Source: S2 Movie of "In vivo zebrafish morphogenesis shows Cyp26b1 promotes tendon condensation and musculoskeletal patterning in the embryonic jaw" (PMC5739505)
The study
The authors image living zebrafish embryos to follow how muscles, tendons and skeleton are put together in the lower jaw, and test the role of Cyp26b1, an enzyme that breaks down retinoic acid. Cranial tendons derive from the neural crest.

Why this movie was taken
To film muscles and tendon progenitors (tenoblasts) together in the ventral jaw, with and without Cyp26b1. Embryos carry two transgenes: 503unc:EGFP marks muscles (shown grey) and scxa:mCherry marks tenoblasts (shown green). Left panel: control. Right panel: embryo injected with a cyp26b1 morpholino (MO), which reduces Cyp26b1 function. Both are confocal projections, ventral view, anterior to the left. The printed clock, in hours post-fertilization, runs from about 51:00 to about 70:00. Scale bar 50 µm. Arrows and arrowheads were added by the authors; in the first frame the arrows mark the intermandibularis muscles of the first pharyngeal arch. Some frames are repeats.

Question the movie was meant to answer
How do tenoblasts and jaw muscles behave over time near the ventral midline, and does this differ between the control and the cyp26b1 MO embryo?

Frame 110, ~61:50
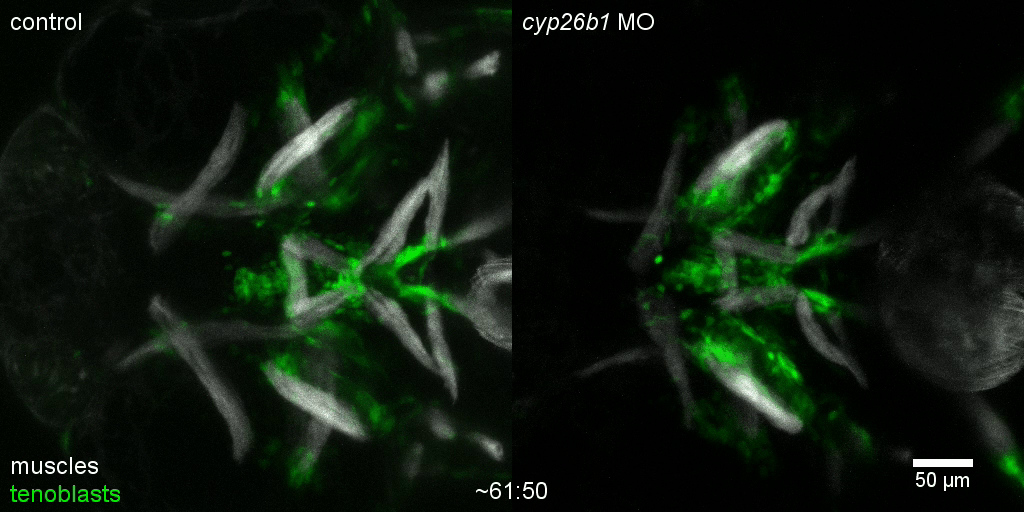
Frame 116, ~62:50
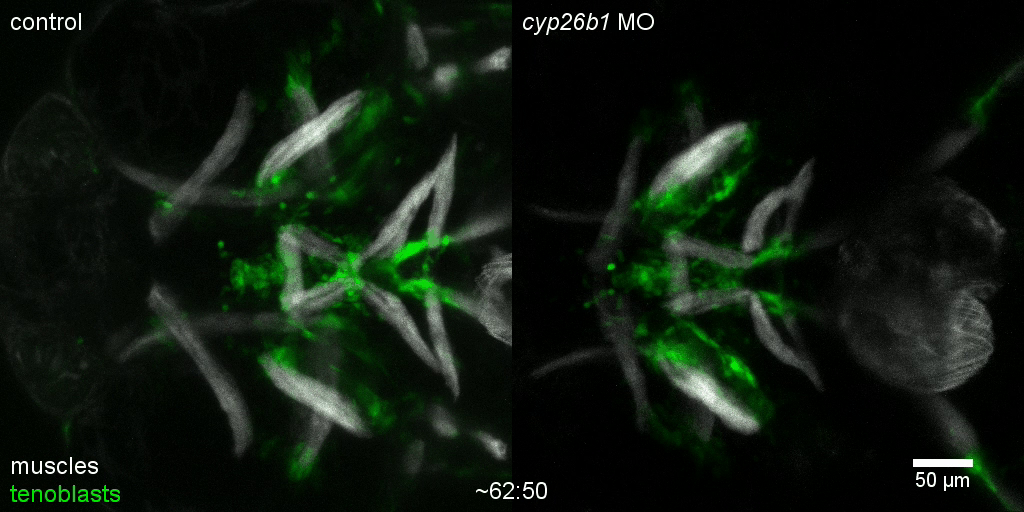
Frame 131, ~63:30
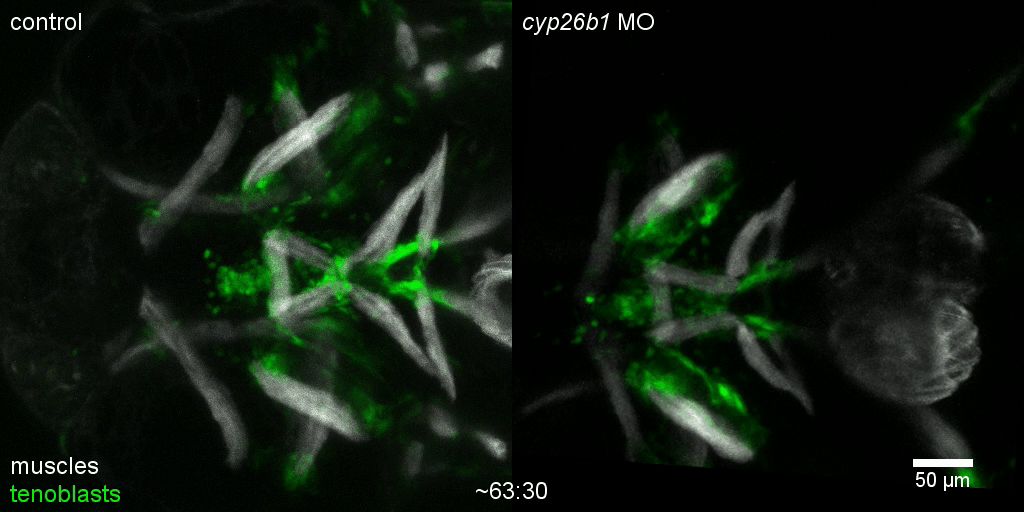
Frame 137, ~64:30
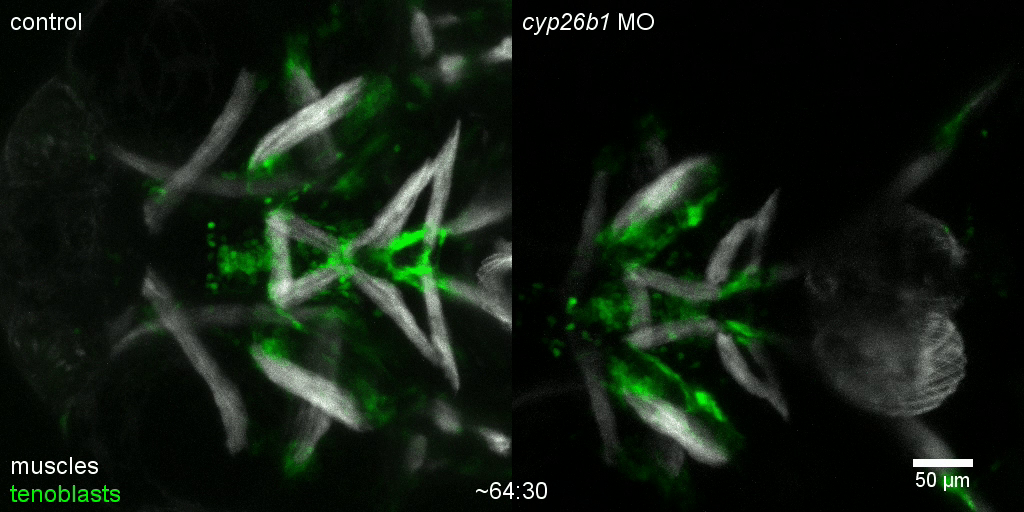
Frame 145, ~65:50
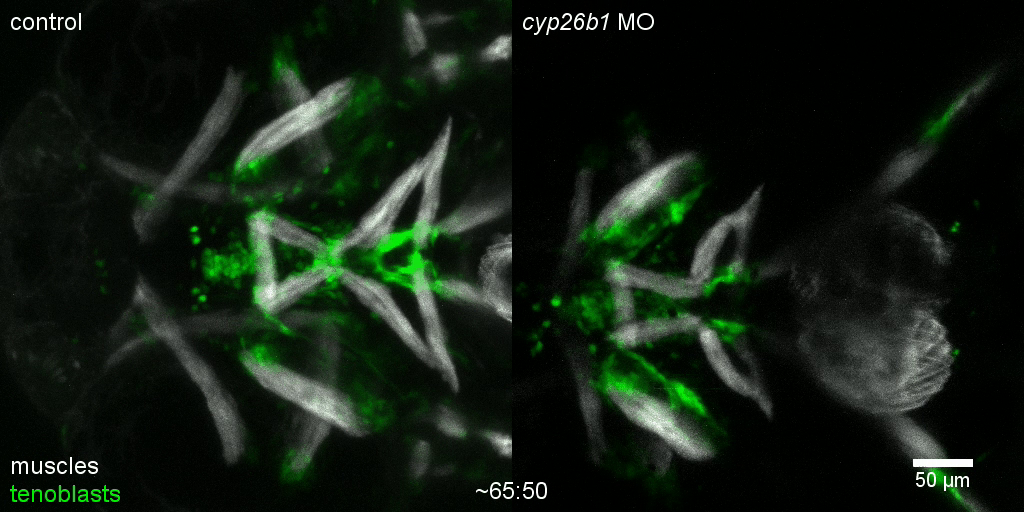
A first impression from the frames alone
A second midline tenoblast site starts after the hub is compact, as a thread that precedes visible muscle contact. Seen: no thread spans the arms at 60:10. One is present at about 61:20, becomes a chain by 63:30, meets one hyohyoideus tip by about 64:30, is a dense wedge by 65:50 and then levels off. Known: in zebrafish heads, scxa-positive cells can arise without muscle but need it to persist. Inference: midline tendons are built one after another, and here tenoblasts may bridge the gap first and give the muscle a target, either by migrating medially from the arms or by resident cells switching on scxa. Muscle too weakly labelled to see could still have arrived first.

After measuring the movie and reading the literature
Tendon cells bridge the jaw midline before muscles
In the one control fish filmed, a thin strand of tendon-forming cells crosses the gap between two opposing jaw muscles hours before the muscle tips come close; the source paper already describes this, but its text does not mention that the knockdown fish also makes a thin strand, which stays faint.

In the control jaw the last midline tendon forms between the two hyohyal (hyohyoideus) muscles. The first reader's observation holds in the only control embryo that carries both labels (1 of 1). No strand passes the test in 7 frames from 60:10 to 61:10; one passes in all 34 from 61:20 to 67:00. It brightens from 43 to 119 at 63:30 and about 207 at 65:50, after which the display saturates. When it appears the muscle tips are 59 px apart and the muscle channel in the gap is at background; the tips close to 20 px by 67:10. Faint gap signal from 60:30 comes earlier than the reader's start.

The source paper says this. It puts the hub first, the sternohyoideus condensations at about 60 h, and last the condensation connecting the hyohyal muscles, formed when tenoblasts from each tip meet around 63 h; it concludes that condensation precedes morphogenesis of this junction. Figure 7E' and the movie's own arrowhead mark it. In mouse eye muscles, tendon condensations also precede, and can form without, muscle.

Cause is untested. No ablation, photoconversion, early myoblast marker or z-stack is available, so the 'target' role and the source of the cells remain inference. Two things count against a firm tendon-first lead. In S1 wild type, hyohyal tips taper and nearly meet at about 61:20-62:00, about when the S2 strand appears, although that is another embryo and reporter. Fixed wild type at 60 h already shows scxa signal close to spanning the tips. Weak muscle signal from 63:10 onward, later under saturated green, also cannot be excluded.

One by-product is not in the text. The single morphant, where the paper reports no hyohyal condensation, has a thin scxa strand across the gap in 36 of 39 frames from 60:30 to 67:00, against 0 of 39 in a displaced window. It stays near 20 while the control strand saturates. After 67:00 only 5 of 17 frames pass, so its later fate is open. Fixed mutants at 60 h show a tip-to-tip bar too, but a bright one, so live and fixed data agree on bridging and not on brightness. That bridging and condensation are separate steps is a suggestion from one live embryo with unmatched display scales. It would need strand counts and matched intensities in several mutants. Verdict: real, correctly seen, already reported; low novelty.

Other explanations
1) Muscle arrives first or together but is too dim here: about 15%. For: S1 wild type, another muscle reporter, shows thin tapering tips that nearly meet at 61:20-62:00, close to the S2 strand onset; different embryo, so staging may differ. Also marginal R rise from 63:10. Against: gap R at background at 61:20, while muscle tips are easily seen at high gain. Needs an early myoblast marker: not available.
2) A depth change brings an existing strand into view: about 10%. For: projections only; drift; fixed wild type at 60 hpf already has scxa close to spanning between hyohyal tips (Fig 6A'; a check, S4B), earlier than this movie. Against: a smooth rise over 4 h with neighbours steadily in view. Needs z-stacks: not available.
3) Display or compression artefact: under 3%. Displaced control window 0/41 from 60:10; it becomes the tendon that the authors mark.
4) Part of the sternohyoideus tendons: under 5%. It lies on the line between hyohyal tips.

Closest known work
Nearest: PMC5739505 (the source, opened): same movie and event, described and annotated. Left as new for the control: only a finer onset time and the bead position, n = 1.
PMC7707851 (opened, passages): mouse eye muscles; Scx-GFP condensations bridge the anlage and future insertion foci before muscle splitting and form in muscle-less Myf5 mutants. Same principle, other muscle, species and method.
PMC6662971 (opened, passages): names the scxa+ hyohyoideus junction at 72 hpf; hyohyoideus fibres overextend, or cross the midline, in 6/8 scxa mutants. No formation sequence in the passages read.
PMC12891946 (opened, passages): names a HH-HH tendon and live-images scxa:mCherry for Wnt response; no bridging strand in the passages read.

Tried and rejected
Repeated frames as the cause of onset: rejected, frames 100-117 all change. Muscle in the gap at strand onset: none above the control spot. MO strand as mere haze: rejected for 60:30-67:00 (36/39 frames; null window 0/39). My first strand test without a brightness floor was too loose (MO 6/17 before 60:00) and was replaced. My claim that the MO strand lasts to 69:10 was withdrawn (5/17). The a check kymograph has one outlying column near 66:20, probably misregistration. The automatic scale-bar reading (23 px) was unreliable, so distances stay in pixels. A check failed on a library argument and was rerun as a check.

